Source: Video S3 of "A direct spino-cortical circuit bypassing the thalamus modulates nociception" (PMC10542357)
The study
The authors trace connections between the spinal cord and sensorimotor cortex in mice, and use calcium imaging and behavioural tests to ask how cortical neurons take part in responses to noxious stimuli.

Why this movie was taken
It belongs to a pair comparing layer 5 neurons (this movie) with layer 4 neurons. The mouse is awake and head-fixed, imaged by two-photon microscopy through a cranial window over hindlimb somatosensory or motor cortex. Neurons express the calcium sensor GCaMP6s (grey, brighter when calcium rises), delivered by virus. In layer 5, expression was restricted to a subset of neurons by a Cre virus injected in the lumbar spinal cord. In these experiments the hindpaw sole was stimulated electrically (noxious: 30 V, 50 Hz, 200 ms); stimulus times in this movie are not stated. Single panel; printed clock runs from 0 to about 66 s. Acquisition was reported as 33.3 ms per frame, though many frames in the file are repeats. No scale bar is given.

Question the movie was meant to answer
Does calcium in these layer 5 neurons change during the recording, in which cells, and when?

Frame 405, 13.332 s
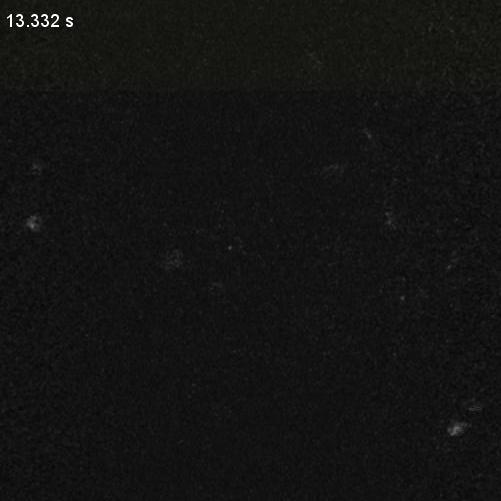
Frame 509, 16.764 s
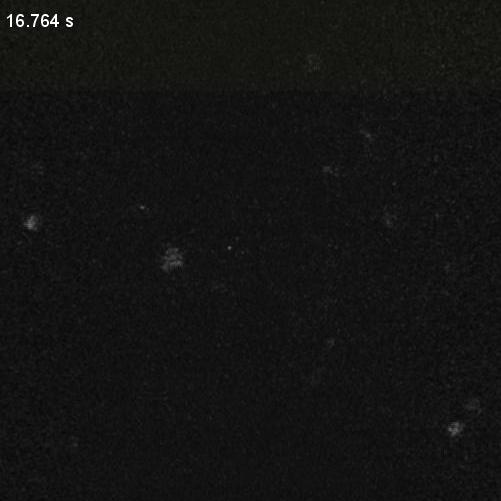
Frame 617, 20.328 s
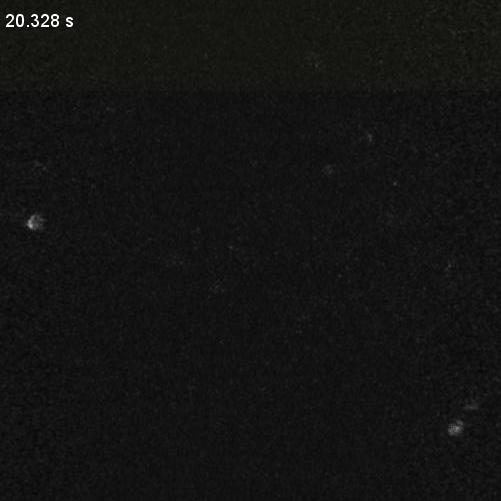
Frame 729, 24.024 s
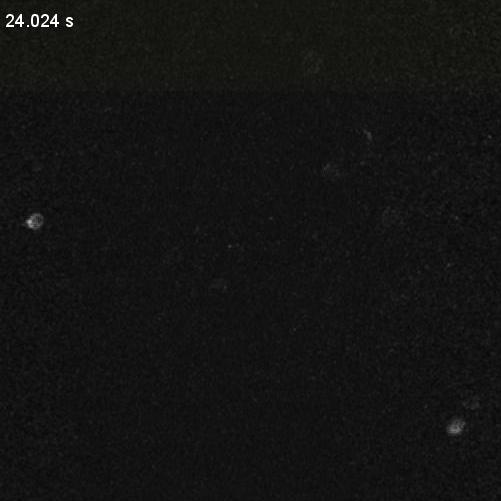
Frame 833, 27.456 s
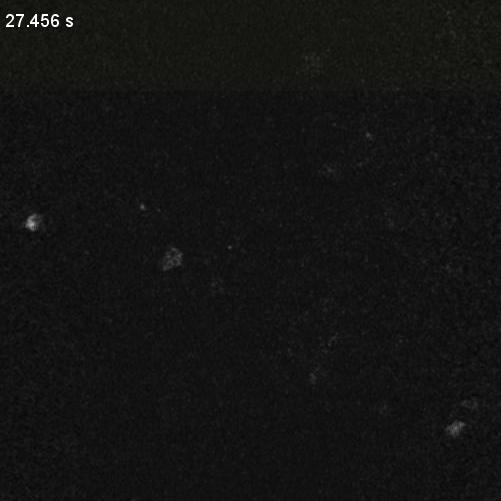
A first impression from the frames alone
Ongoing activity in one output cell falls after each stimulus marker and then builds again. Seen: whenever this cell is bright, its signal falls after the marker, usually within a second, and often climbs before the next one. The left-of-centre cell rises at the same time. Established: GCaMP6s falls only as fast as calcium clears and unbinds, so a dip implies a real drop in spiking if focus is stable. Inference: hindpaw input may suppress some lumbar-projecting layer 5 cells while exciting others, probably through local inhibition. The background mentions only participation in noxious responses, so suppression would add a second sign of response.

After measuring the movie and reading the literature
One spinal-projecting cell dims after each paw shock
In an awake mouse, one layer 5 neuron whose labelling suggests it projects to the lower spinal cord lost about 30% of its calcium signal within about a second of all 9 presumed foot shocks that found it bright, and rose past its earlier level before 5 of the 8 next shocks, while a nearby cell was excited.

What cannot be tested comes first. These files hold no spikes, no interneuron signal, no body video, no calcium-independent label, and no mild-shock or sound trials. Why the cell dims is therefore open, and the finding rests on one cell in one mouse.

The source paper presents lumbar-labelled layer 5 neurons as cells switched on by a noxious foot shock. In its layer 5 movie a yellow bar appears 13 times. A left-of-centre cell fires a transient at all 13, so the bars are very probably the shocks.

The far-left cell does the reverse. In 9 of 9 cases where it was bright, its signal fell, to 71% on average; equally bright moments average 103%, and 54% of them fall. The result does not depend on the brightness cut-off, and is strongest at the true marker times. It climbed past its earlier level before 5 of 8 following markers, so rebuilding is common but not the rule.

Is this calcium or movement of the brain? The soma keeps its outline while dimming. Brain motion does rise after 7 of the 9 markers, mostly slightly, but the three markers without a rise still dip and depth does not scale with motion. Eight small processes used as focus controls show no significant fall, although six are slightly lower. Two other cells also count against a purely private effect: c470 falls at 8 of 9 and c455, weakly, at 7 of 9. The changes in c470 do not follow the far-left cell's, which argues against one shared focus shift and makes it a candidate second suppressed cell. I put a real drop in firing at about 80%.

Local inhibition by paw input, the first reader's cause, is untested. The cell is also low in spontaneous motion bouts (6 against 16 units in stillness), as are the movement-suppressed layer 5 neurons recorded in motor cortex (17 of 45; PMC4451462). A startle could silence it without any pain-specific circuit, and I rate that somewhat more likely.

The paper neither reports nor plots suppressed cells. Fig. 5 and Fig. S6 show rises, apart from one unremarked trivial dip in S6c. The layer 4 movie gives no clear counterpart, though absence there is not shown. Suppression of S1 neurons by noxious heat is already published in facial cortex (PMC9243138). What is left as new is one imaged example in a lumbar-projecting cell. Rescoring the authors' recordings for decreases, with mild-shock trials and limb video, would settle how common it is.

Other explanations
1. SHOCK-EVOKED MOVEMENT OR AROUSAL suppressing the cell (about 47%). For: low in motion bouts (r=-0.61); small motion rise after 7 of 9 bright markers. Against: 3 of 3 markers without a rise still dip; dip depth does not scale with motion. Body movement not filmed.
2. SENSORY-DRIVEN INHIBITION by the paw input (about 33%). For: zero-lag locking, fall visible by 0.13-0.40 s. Against: nothing tests it; no interneuron record, no innocuous control.
3. FOCUS OR MOTION ARTEFACT (about 13%). For: registration finds shifts up to 8 px in bouts; c470 and, weakly, c455 fall too; 6 of 8 small-process controls are slightly lower. Against: unchanged outline, no significant control fall, changes uncorrelated between far-left and c470, 0.8 s progressive fall and 2-4 s regrowth.
4. COINCIDENCE plus selection by eye (about 4%). For: one cell, slow large swings. Against: 9/9 at cut-offs 7-10, p=0.00015, zero-lag minimum.
5. OVERLAY, COMPRESSION OR BLEACHING (about 3%). Against: bar covers y<90, cell at y221; bar lasts 1-2 sampled frames, dip lasts seconds; signal later exceeds its former level.

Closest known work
NEAREST: PMC9243138 (passages read): single units in mouse facial S1; noxious heat suppressed 60% of barrel-field and 22% of dysgranular layer 2/3 neurons. Same: noxious input suppresses some S1 neurons. Differs: face, heat, spikes, layer 2/3 for those percentages, projection not identified.
PMC4451462 (passages read): layer 5B motor cortex of awake mice; 17 of 45 cells suppressed and 24 enhanced by self-paced movement. Same: rest-active, movement-low behaviour. Differs: no noxious stimulus.
PMC10209111 (passages read): hindlimb S1; 56% of layer 5 units respond to paw mechanical stimulation, and enhanced and suppressed units are tabulated (Fig. 4c counts not seen). Layer 6 activation silences layer 5. Differs: anaesthetised, mechanical, projection not identified.
PMC6460949 (passages read): anaesthetised layer 2/3 hindpaw imaging; reports no cells with decreased calcium, perhaps by selection.
PMC9732016 (passages read): corticospinal imaging in motor learning; no shock suppression in the passages.
PMC7616379 (not opened): cells silenced by sensory-evoked inhibition in barrel cortex.
LEFT AS NEW: one example, by calcium imaging, in a cell virally labelled as lumbar-projecting, in an awake mouse.

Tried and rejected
Motion as sole cause: 3 of 3 markers without a motion rise still dip, depth does not scale with motion. My earlier statement that six markers were free of detectable motion was too strong: they are quieter, and four of the six show a small rise (0.05 px or less in two of the other cases is treated as no rise; three such markers in all). Focus: 8 small-process controls, none significant, 6 slightly down. General dimming: not shared by most cells, but c470 falls at 8 of 9 and c455 at 7 of 9. Halo of c455 as source of c470: not supported (r=-0.13). Automatic layer 5 scan of 60 ROIs: 2 low, 7 high at p<0.01, recovering the visibly excited cells. Layer 4 repeat unclear. Exponential fits per event were too noisy to show a full spike stop. 'Always rebuilds' rejected: 5 of 8. Blind fall events near markers (6 of 6 within 0.53 s) are not used as evidence, since one precedes its marker and the windows blur time.

